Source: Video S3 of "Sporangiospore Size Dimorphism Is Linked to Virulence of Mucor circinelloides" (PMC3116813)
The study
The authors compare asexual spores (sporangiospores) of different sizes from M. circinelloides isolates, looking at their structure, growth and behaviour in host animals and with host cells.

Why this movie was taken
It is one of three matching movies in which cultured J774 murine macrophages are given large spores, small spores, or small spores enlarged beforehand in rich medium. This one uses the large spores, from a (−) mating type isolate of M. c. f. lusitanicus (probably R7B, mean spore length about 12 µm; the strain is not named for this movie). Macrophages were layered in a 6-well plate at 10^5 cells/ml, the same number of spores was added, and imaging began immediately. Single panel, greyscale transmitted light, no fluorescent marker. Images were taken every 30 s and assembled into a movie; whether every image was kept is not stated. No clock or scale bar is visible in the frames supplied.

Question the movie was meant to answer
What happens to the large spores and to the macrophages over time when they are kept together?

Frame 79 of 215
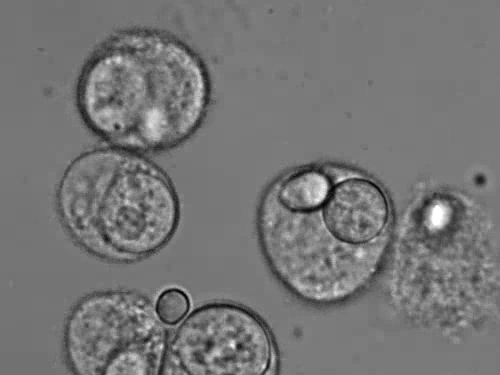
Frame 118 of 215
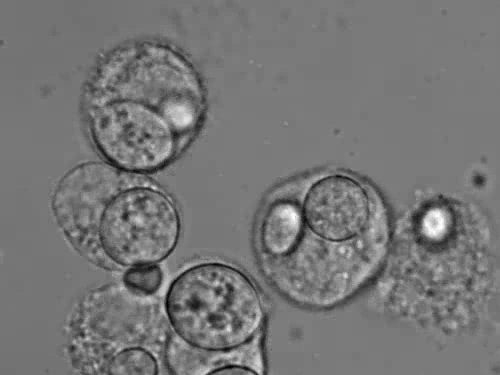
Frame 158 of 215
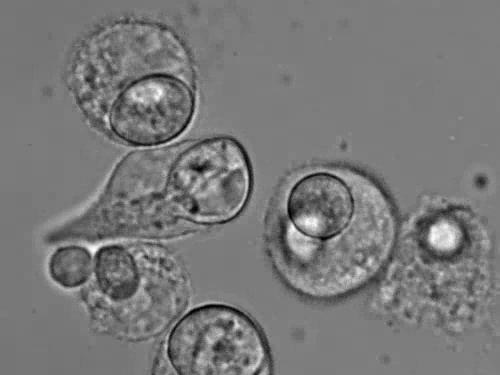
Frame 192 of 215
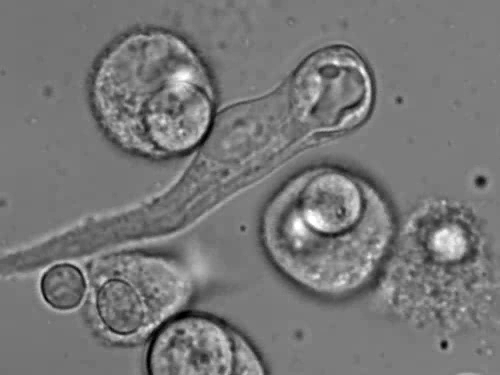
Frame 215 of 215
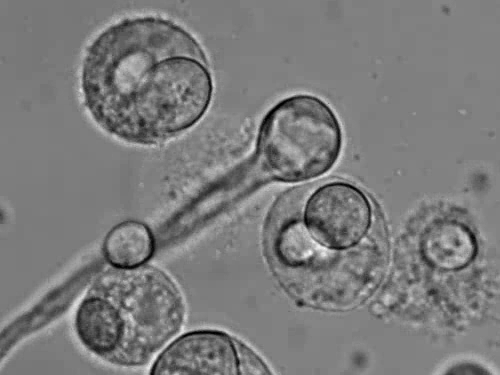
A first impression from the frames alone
The host gathers back along the tube before it lyses, so rupture may not come at maximum stretch. The host looks longest and thinnest around frames 184 to 192, with membrane draped along much of the process. By frames 202 and 208 it has become a compact, taut sheet over the spore and the tube base, with more of the tube apparently bare. The notes place lysis only after this, at frames 209 to 210. If the tip had already left the host, the macrophage kept its outline for several frames while pierced, perhaps sealed tightly around the tube, and contracted before failing. Simple overstretching predicts failure at peak length. A retraction phase instead suggests contraction-driven rupture, delayed failure of a seal, or a host death programme. The thin membrane is hard to separate from the tube wall, so the moment of exit is uncertain.

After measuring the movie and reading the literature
Stretched macrophage draws back before it bursts
In one macrophage, the only one seen stretched along a fungal tube growing from inside it, the cell body drew back around the spore about 14 movie frames before the cell burst, but whether this drawing back caused the burst could not be tested.

The tests that would settle this (membrane label, permeability dye, myosin inhibition, wider field) cannot be run on this movie. What follows is one cell: the only stretched macrophage, and one of two with a growing tube in the movies opened.

A Mucor spore germinates inside the macrophage and draws it out. From frame 160 to 188 the visible spore-to-tip distance rises from 199 to 369 px. From about frame 190 the process leaves the picture, so the moment of greatest length, and of tube exit, are unknown. Between 192 and 195 the whole germling also slips 45-50 px along its tube, which mimics shortening. At the picture edge the width does not change between same-focus frames, so there is no sign there of newly bared tube. The automatic sleeve widths are noisy too, some still wide at 201-203.

Even so, in coordinates fixed to the spore, host material returns. On the lower side, 60-80 px from the spore, the outer outline lies 16-25 px from the axis in 178-194 and 27-38 px where it can be read in 195-208; the bare wall after lysis is at 17.5 px. In matched focus, 190 against 206 gives 20 against 37 px. The waist beside the spore widens from about 66 to 95 px, while the upper edge barely moves, so rotation alone does not explain it. The thick sleeve, 39 px wide at 280 px from the spore in frame 192, is 22 px in 209-210. The outline is sharp at 208 and a ghost at 210. Gathering therefore starts about 14 frames before failure, nominally seven minutes if every 30-s image was kept.

Cause is untested. Against contraction-driven rupture, the outline is nearly steady just before failure. In the same field another macrophage lyses between frames 37 and 38 while round, with no visible tube: of two lyses noted here, one needed no stretch. In S5 a tube protrudes from a blebbing, never-stretched host for about 40 frames before collapse, and S4 shows no germination or lysis in 32 sampled frames. The sequence repeats in 0 of 2 other movies.

The source paper reports germination and lysis, leaves the trigger open, and its Figure 3 skips these stages. The nearest paper, PMC3430864, already describes extensive stretching followed by membrane retraction from a growing Candida hypha in J774.1 cells, with the host surviving. What remains new is Mucor, and lysis after the retraction, in one cell: a new case of a known kind.

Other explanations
These are not mutually exclusive.
1. Death programme or toxin-like injury, gathering a bystander or early sign. Seen: 1 of the 2 macrophage lyses noted in this field (right-hand cell, frames 37-38) occurs while round, with a bright small body (probably an ungerminated spore) and no visible tube, so stretch is not required. Literature: GSDMD and candidalysin in Candida escape (PMC8602704; PMC6189146, abstract); apoptosis genes induced by R7B in J774A.1 (PMC6428757). Against: no dye or reporter here. About 0.5 as cause of lysis.
2. Contraction-driven rupture. For: order of events. Against: 14 frames from first gathering to failure, and the outline is nearly stable in 206-208. About 0.1.
3. Delayed failure of a seal around the exiting tube. For: in S5 (1 cell) a tube protrudes for about 40 frames before collapse. Against: no seal visible, exit off-frame in S3, S5 tube may be membrane-covered and its host already dying. About 0.2.
4. Geometry only (shift, rotation, focus). For: 45-50 px shift, focus cycling. Against: same-focus change in spore-fixed axes, waist widens without loss on the upper side. About 0.15.
5. Overstretch rupture at peak length: disfavoured for the cell body, but off-frame length is unknown. About 0.15.

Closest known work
NEAREST, opened: PMC3430864. J774.1 with Candida albicans: 'extensive stretching of the host cell ensued, after which the macrophage plasma membrane retracted back from the growing hypha', one example. Same: stretch then retraction in a J774-line cell. Different: Candida; that cell had engulfed an exposed hypha and stayed viable. Left as new: Mucor, a tube germinated inside the cell, and lysis after the retraction, in one cell.
Also opened, passages only: PMC5897098 (stable actin cuff around partly engulfed Candida hyphae, not contracting for at least 90 min); PMC8602704 (GSDMD-dependent Candida escape with propidium iodide time-lapse); PMC8053999 (few relevant passages returned; its abstract, a check, reports actin-myosin-dependent hyphal folding); PMC6428757 (R7B and J774A.1 transcriptomics, apoptosis response); PMC10849972 (M. circinelloides swelling restricted in phagosomes). None showed this sequence in the passages read.
Abstracts only: PMC6189146, PMC4072798.

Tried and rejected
Tests the claim needs but that cannot be run: membrane label (cover of the tube), propidium iodide (time of permeabilisation), actin or myosin perturbation (force), wider field (host length, tip exit).
Tried: automatic circle tracking, locked onto inner edges and discarded; automatic sleeve widths, noisy, usable only where the overlay follows outer edges; fixed-column distal width, negative; spore-fixed two-sided outline with same-focus pairs, supports gathering on the lower side and waist but not on the upper side at 60-80 px; S4 resampled, negative control. No physical scale: the Figure 3 caption gives no scale-bar value.

